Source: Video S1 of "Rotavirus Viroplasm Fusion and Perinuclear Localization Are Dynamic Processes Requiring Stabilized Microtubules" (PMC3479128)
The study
The authors infect cultured monkey kidney cells with rotavirus and follow viroplasms, the membrane-less bodies in the cytoplasm where the virus replicates. They use live imaging, immunofluorescence, electron microscopy and drugs acting on microtubules or a kinesin motor.

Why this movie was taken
To follow individual viroplasms in living cells during infection. The cells are MA104 stably expressing NSP5-EGFP, infected with simian rotavirus SA11 (25 viroplasm-forming units per cell); no drug treatment is mentioned. NSP5 is a viroplasm protein, so the EGFP signal (shown in grey) marks viroplasms. Single panel, confocal time-lapse with a 63× objective, at 37°C. The caption states 4 to 20 h post-infection, one frame per 20 min; the file has only 25 frames, which does not fit both figures, so the real interval is unsure. No clock is printed. Yellow arrows were added by the authors to point out sites of interest. Scale bar 10 µm.

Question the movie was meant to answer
What happens to individual viroplasms over the course of infection: do their number, size, position or relation to one another change, or stay the same?

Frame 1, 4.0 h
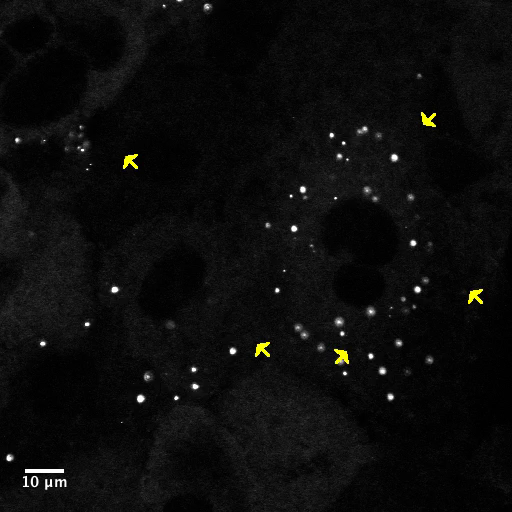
Rotavirus has turned the cytoplasm of these MA104 cells into a set of scattered replication sites. After entry, viral particles transcribe their double-stranded RNA segments. The newly made NSP5 and NSP2 then gather with viral RNA, polymerase and core proteins into viroplasms, where genomes are copied and packaged into new particles that later bud into the ER. The host's own NSP5-EGFP joins these bodies, so it reports where viroplasm material collects, though not whether replication is active.

At 4 h, infected cells already hold many separate, rounded viroplasms, from barely resolved specks to bodies about 2 µm across. The cell with two dark nuclear profiles has several dozen, spread around the nuclei and out into the cytoplasm; its neighbour has about ten, more peripheral. Such numbers fit many independent starting sites at this high viral dose. Some dim, blurred bodies probably lie off the focal plane, so brightness is an unsafe guide to size. Other cells show only diffuse NSP5-EGFP, and often more of it, which suggests they lack viroplasms to draw in the soluble pool, although expression may also differ.

The test now is whether these bodies stay independent, grow, move toward the nucleus or fuse, perhaps with help from microtubules.

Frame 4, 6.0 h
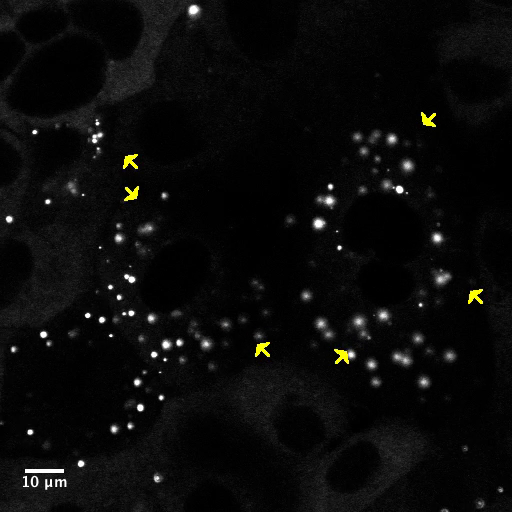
Viroplasms in the binucleate cell are now mainly growing. Its number stays at several dozen, but many bodies are wider and brighter, while the diffuse NSP5-EGFP around them fades. Viroplasm-free neighbours keep their diffuse signal, so recruitment from the soluble pool is a better explanation than bleaching, although focus and blur may exaggerate the apparent widths.

The neighbouring cell is still adding sites. Its roughly ten bodies have become about three dozen, many of them small and beside the nucleus, probably through new assembly as viral proteins accumulate, though some may have entered the focal plane. Others rim an adjoining dark area that is probably a separate infected cell. Infection is therefore not synchronous from cell to cell.

Some viroplasms have come close together, forming a lobed cluster beside the two nuclei. Below the nuclei, two bodies about 5 µm apart at 4.0 h have closed to about 2.5 µm and now touch. A pair that began 2.5 µm apart looked two-lobed at 4.7 h, then moved apart again, so an approach need not end in fusion, and no merger is clear yet.

Below, a viroplasm-free cell has divided into two daughters, consistent with its being uninfected or at an earlier stage, since established rotavirus infection arrests cells in S/G2 (PMC5473577).

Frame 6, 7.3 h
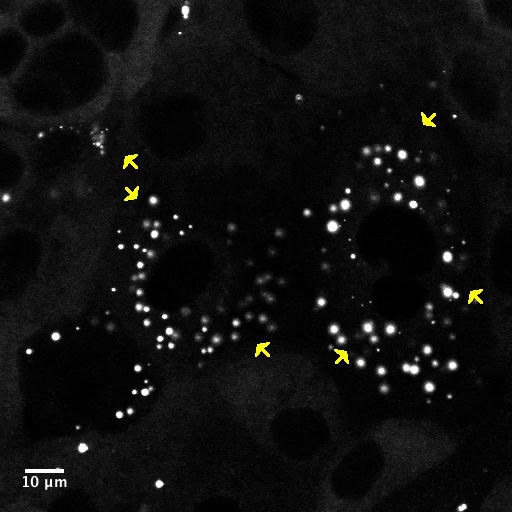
The viroplasms of the binucleate cell are mostly holding their places and remain discrete bodies. Much of the constellation shifts together with the nuclei, so cell movement explains more of their displacement than individual transport. They look sharper and brighter, but the diffuse background also rises slightly in viroplasm-free cells, so focus or signal level may contribute and further growth is unproven.

Contacts now have different outcomes. The lobed cluster beside the nuclei has resolved into one large, bright body with a smaller neighbour. Liquid-like coalescence could do this, but rearrangement or sharper focus could too. The pair below the nuclei is still two-lobed. New specks near the nuclei may be fresh assembly or bodies entering focus.

In the neighbouring cell, viroplasms formerly scattered on one side now line the nuclear edge, most of this by 6.7 h. This suggests inward movement, possibly along microtubules, though the cell's own reshaping could help.

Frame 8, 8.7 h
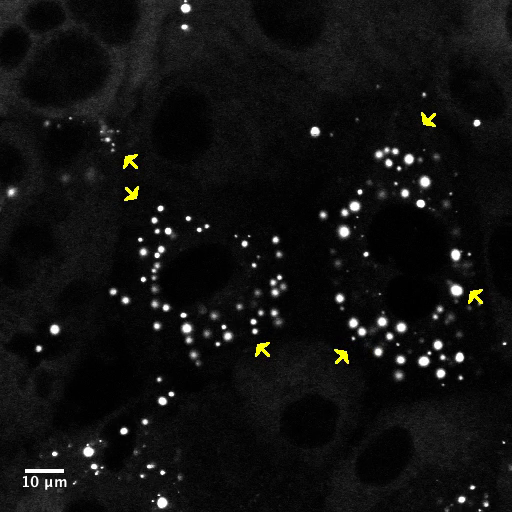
Viroplasms in the binucleate cell are now fusing. The pair below the nuclei, which drew together and has been in contact since about 6 h, becomes one round, brighter body by 8.0 h and stays single at 8.7 h. Beside the nuclei, the large body and its small neighbour still touch at 8.0 h, then form one round mass; a fainter body on its other side, present since 6 h, is not part of the merger. Neither partner reappears elsewhere, so coalescence is likelier than one hiding behind the other, and rounding up suggests liquid-like material. Contact for an hour or more before a quick merger suggests that a barrier had to give way, perhaps a surface layer or ER between them. Most other viroplasms keep their arrangement as the whole cell drifts.

The neighbouring cell probably fuses a pair too: below its nucleus, a bright viroplasm and a blurred one overlap at 7.3 h and are replaced by a single larger body at 8.0 h. On the far side of its nucleus, viroplasms sharpen from blurred to discrete, probably through a focus or cell-shape change rather than new assembly.

The adjoining dark area shrinks and its viroplasms rearrange, probably as its cell changes shape or a different level of it comes into focus. Many bodies now appear beside it, too abruptly to track their origin.

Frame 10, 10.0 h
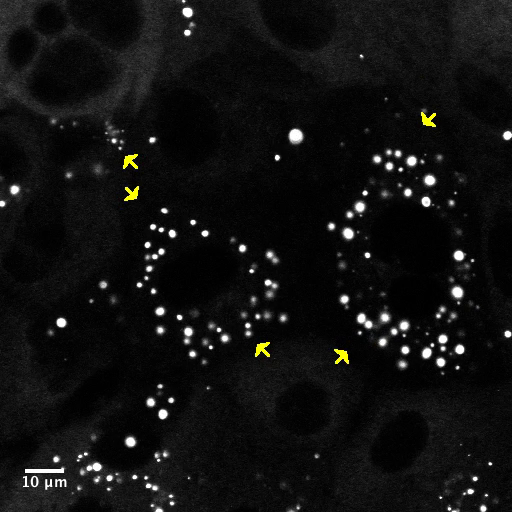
Viroplasm fusion is now clear in the neighbouring cell. Beside its nucleus, two bodies come side by side by 9.3 h and are replaced by one larger, brighter viroplasm at 10.0 h; a small pair across the nucleus does the same. Its sites fall from about 47 to 42, so merging probably outpaces new assembly here, though some may have left focus. Viroplasms on the far side draw closer to one another and to the nucleus, perhaps pulled inward along microtubules, which would also raise the chance of contact. In other work on rotavirus, microtubule-depolymerizing drugs impair both coalescence and perinuclear gathering (PMC11125917).

In the binucleate cell, the fused body beside the nuclei stays single and round, while the faint body that overlapped its edge moves away as a separate small viroplasm, so contact can also end without fusion. Other close bodies stay separate, and the whole set tightens slightly around the nuclei. One viroplasm now has a dim centre, possibly material excluding NSP5, but one frame cannot establish that.

The adjoining dark area has widened again, so a shifting nucleus or changing focal plane fits better than loss of the cell.

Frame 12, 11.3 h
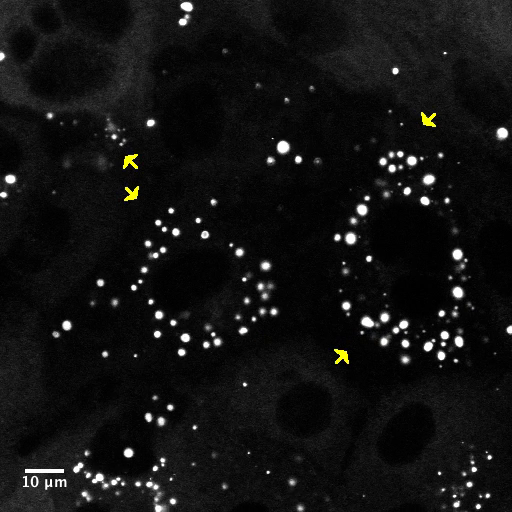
Viroplasm fusion is now repeated within single cells, and in the neighbouring cell it is trading many small bodies for fewer, larger ones: about 38 remain of the 47 at 8.7 h, and more of them are wide. Two touching pairs on the side facing the binucleate cell each become one rounder, brighter viroplasm by 10.7 h, and another pair below the nucleus is single by 11.3 h. In the binucleate cell, the pair below the nuclei that lay 2.5 µm apart at 4.0 h stays as two bodies until 10.7 h, then becomes one elongated body, probably caught before it rounds up. The total in this cell stays near 70, so small bodies there keep pace with mergers. Closely spaced neighbours elsewhere remain separate, so proximity alone still does not ensure fusion.

The viroplasm with a dim centre now looks solid, while a formerly solid one beside the neighbouring cell's nucleus shows a dim core. Such cores may be short-lived inclusions that exclude NSP5, or depend on where the optical section cuts.

Small bodies appear between the two cells' upper regions and in a cell below that keeps its diffuse NSP5-EGFP. Later assembly would explain them, as would entry into focus.

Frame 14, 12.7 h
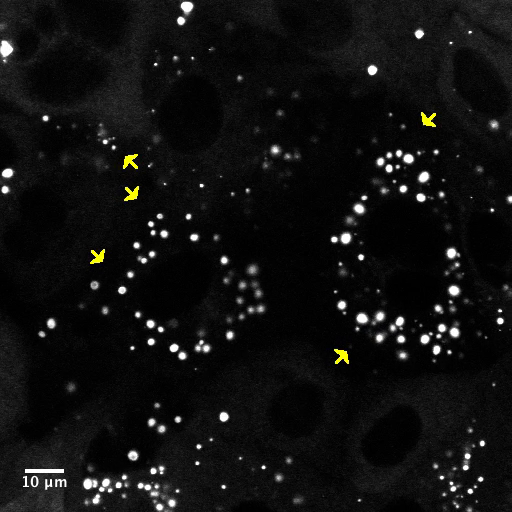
Fusion continues in the neighbouring cell, and several viroplasms now show internal structure. On its side away from the binucleate cell, a small body and a larger one at the nuclear edge are replaced by one bigger viroplasm by 12.0 h, which has a dim centre at 12.7 h. A viroplasm lying farther out from that edge is solid until 12.0 h, then becomes a ring, and a large body in the cell below also gains a dim core. NSP5 may be excluded from a pocket of other viral material or fluid, but the optical section or loss of signal saturation could reveal a core already there. The core seen beside the nucleus at 11.3 h is no longer visible.

In the binucleate cell, the elongated body below the nuclei has become rounder, its length-to-width ratio falling from about 1.5 at 11.3 h to 1.15 by 12.0 h, which supports liquid-like relaxation within one frame interval. Most other viroplasms hold their arrangement. A trio below the neighbour's nucleus remains clustered but unmerged.

Specks around an upper nucleus could be new assembly, but that nucleus also sharpens, so focus may contribute.

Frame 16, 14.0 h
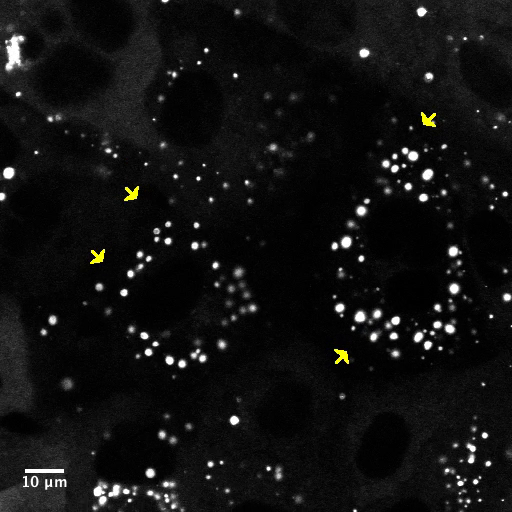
Viroplasm fusion has slowed. The binucleate cell keeps nearly the same set of large bodies around its nuclei. The neighbouring cell offers one candidate merger: at the nuclear edge a viroplasm is two-lobed at 13.3 h and a single rounder, brighter body at 14.0 h, though its partner must have come from outside the optical section. Other close pairs and the trio below the nucleus remain clustered but distinct. The larger, fewer bodies left there by earlier mergers probably diffuse more slowly and meet less often, and a surface barrier may still hold touching ones apart.

The dim cores look changeable. The ring farther out becomes nearly solid by 14.0 h, while a viroplasm above the same nucleus now shows a core. A shifting optical section or turning body explains this as well as inclusions forming and dissolving, so the rings do not mark a stable later stage.

Between the neighbouring cell and the nucleus above it, small bodies become more numerous and brighter, which favours later assembly, though focus may add to it. The bright body in the far upper cell becomes an irregular mass with rounded lobes, probably crowded viroplasms.

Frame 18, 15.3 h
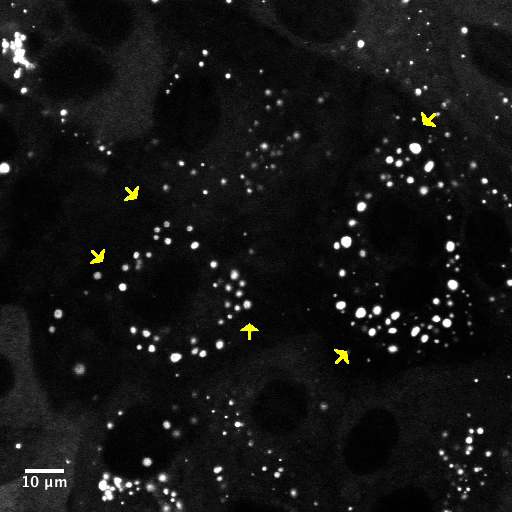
Viroplasm fusion has picked up again, so the slowdown at 14 h was a pause rather than an end point. Above the nuclei of the binucleate cell, a small viroplasm touching a large one is only a side lobe at 14.7 h and is absorbed into one rounded body by 15.3 h. A small pair to the side of the nuclei also becomes single. In the neighbouring cell, two bodies below the nucleus touch at 14.7 h and form one elongated viroplasm, again suggesting liquid-like material still relaxing. In the trio beside it, the two smaller members join into one elongated body at 14.7 h and are single by 15.3 h, leaving two bodies and a dimmer viroplasm nearby; this trio had stayed clustered since about 12 h, so contact is slow to lead to fusion. The newly arrowed viroplasm, on the side facing the binucleate cell, shows a faint dim core.

Cells with diffuse NSP5-EGFP below and to the upper right gain many specks while their bright bodies look smaller. Late assembly seems likely, but fragmentation or a focus shift could contribute. The irregular mass in the far upper cell now resolves into rounded bodies, as expected of clustered viroplasms.

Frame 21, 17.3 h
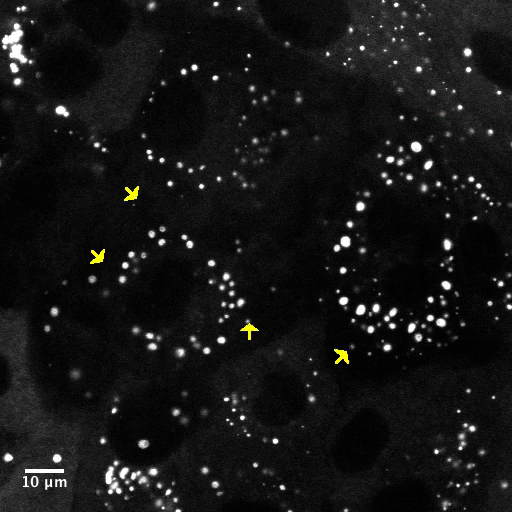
Viroplasm fusion continues in the neighbouring cell, but slowly and one pair at a time. Below its nucleus, a small viroplasm approaches a larger one by 16.0 h, touches it by 16.7 h, and only one body remains at 17.3 h, with no partner reappearing nearby. The elongated product of the earlier merger has become rounder, fitting surface tension acting on viscous material, but it also fades, so part of it may be leaving the focal plane.

The binucleate cell keeps its perinuclear set, yet its population is changing. Small bodies become more numerous around the large ones, and almost half of the large ones are now visibly elongated, in mixed directions, where nearly all were round at 8.7 h. In other work, late rotavirus viroplasms lose sphericity and exchange NSP5 more slowly, as if hardening, while new small ones keep forming (PMC8561643). Hardening could also explain why a small body still sits against a large one at the side of the nuclei without merging, as could a surface layer or intervening ER.

The upper-right cell, which still has much diffuse NSP5-EGFP, gains more specks, making later assembly likelier than a brief focus shift. In the cell between, viroplasms now form a line along the lower nuclear edge; inward transport could do this, as could a changing optical section.

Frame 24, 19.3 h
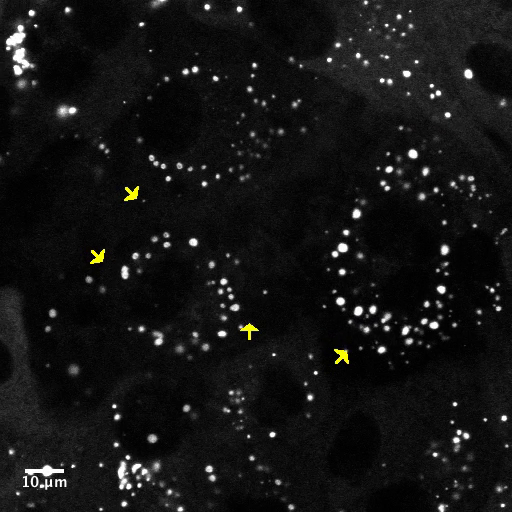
Viroplasm fusion is still going on, now in both main cells. In the neighbouring cell, a pair above the nucleus, side by side for hours, becomes one brighter body by 18.0 h and stays single. On the side facing the binucleate cell, near the authors' arrow, two separate bodies at 18.0 h are one elongated viroplasm at 18.7 h and rounder at 19.3 h, a merger caught while relaxing; a smaller pair just below also becomes single. Two bodies at the nuclear edge away from the binucleate cell draw together and now touch, and members of the cluster below the nucleus are also in contact, though fusion of these isn't yet shown.

In the binucleate cell, two bodies below the nuclei touch at 18.7 h and are joined in one lobed body at 19.3 h. The small viroplasm against a large one at the side of the nuclei remains separate, so a barrier or stiffened material probably persists there. Two large bodies show dim cores in single frames only, again arguing against a stable ring stage.

In the upper-right cell, numerous specks give way to fewer, larger bodies while diffuse NSP5-EGFP persists. Late-assembled viroplasms may now be coarsening by fusion, but I cannot track individual mergers, and focus may contribute.

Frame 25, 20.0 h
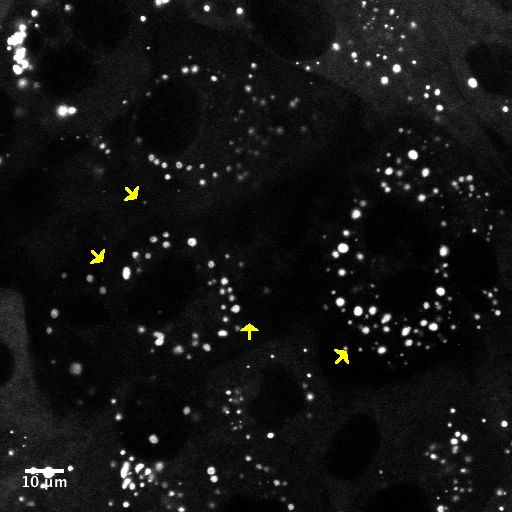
Viroplasm fusion continues to the end of the movie. In the neighbouring cell, the two bodies touching at the nuclear edge at 19.3 h are now one smooth, elongated viroplasm, still relaxing like viscous liquid, and the product facing the binucleate cell is nearly round. The contacting bodies below its nucleus remain lobed, so that merger is unfinished or blocked. In the upper-right cell, a close pair is replaced by one larger, rounder body, and an elongated one beside it has rounded up. This supports late coarsening by fusion there, although small specks and diffuse NSP5-EGFP persist.

In the binucleate cell, the pair that joined below the nuclei is one elongated, still lobed body, while the small viroplasm beside a large one at the side of the nuclei is still separate.

Overall, early viroplasms grow, probably by recruiting soluble NSP5, then merge in pairs, while other cells assemble new ones later. The neighbouring cell ends with fewer bodies, about 33 against 47 at 8.7 h; in the binucleate cell small bodies offset the mergers. Perinuclear gathering is clearest in the neighbouring cell; whether microtubules or motors drive it cannot be judged without the drug experiments.

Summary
Rotavirus builds viroplasms by gathering viral proteins and RNA into membrane-less bodies; NSP5-EGFP reports the bodies, not their replication activity. At 4.0 h the binucleate cell already held several dozen. By 6.0 h many were larger while diffuse NSP5-EGFP around them faded, which suggests recruitment from the soluble pool. The neighbouring cell went from about ten to nearly fifty by 7.3 h, probably mostly by new assembly. By 8.0 h touching viroplasms were merging in pairs, and products rounded up over one or more frames, as viscous liquid would. Mergers continued through 12.7 h, became rare around 14 h (one candidate), then continued until 20.0 h in both cells. The neighbouring cell's viroplasms also gathered near its nucleus, while the binucleate cell's stayed mainly perinuclear. Other cells acquired many viroplasms only after about 12 h. Frame-derived times assume 40-min intervals.

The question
Individual viroplasms change: they grow, touch and fuse, and some move toward the nucleus. In the neighbouring cell the number in focus first rises, then falls by about a third (about 47 at 8.7 h, 38 at 12.7 h, 33 at 20.0 h). In the binucleate cell it rises from 44 at 4.0 h to about 70 and does not clearly fall, because small bodies keep appearing; its largest bodies stop widening after about 9 h and many become less round. The movie answers partly: early size increase and pairwise coalescence are well supported (7.3–8.7, 10.0–11.3, 14.0–15.3 and 18.0–20.0 h), but a single optical plane and long intervals leave counts, origins and some mergers uncertain. Perinuclear gathering is clear mainly in one cell, with a similar late line along the nucleus above it, and its mechanism is untested here.

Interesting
1. Closeness does not set the time of fusion: a pair 2.5 µm apart at 4.0 h stayed two bodies until 10.7 h, a pair first 5 µm apart merged by 8.0 h, and one small body sat against a large one from about 12 h to the end. A surface layer, intervening ER or hardening may delay fusion; the delays are fairly certain, the cause a guess. Fast volumetric imaging with an ER marker, followed by electron microscopy of the same pairs, would test the barrier.

2. Large viroplasms of the binucleate cell were nearly all round at 8.7 h, but almost half were elongated by 17.3 h. This fits reports that late viroplasms lose fluidity (PMC8561643), though unfinished mergers contribute; confidence is moderate. Photobleaching recovery in the same bodies, early and late, would test it. Dim cores, seen in a few frames only, may be optical sectioning.

3. Despite the high viral dose, cells acquired viroplasms hours apart, and one viroplasm-free cell divided by 6.0 h. Uneven uptake, cell state or later spread could cause this. Asynchrony is clear, its cause is not. Neutralizing antibody added after entry would test spread; a cell-cycle reporter would test cell state.

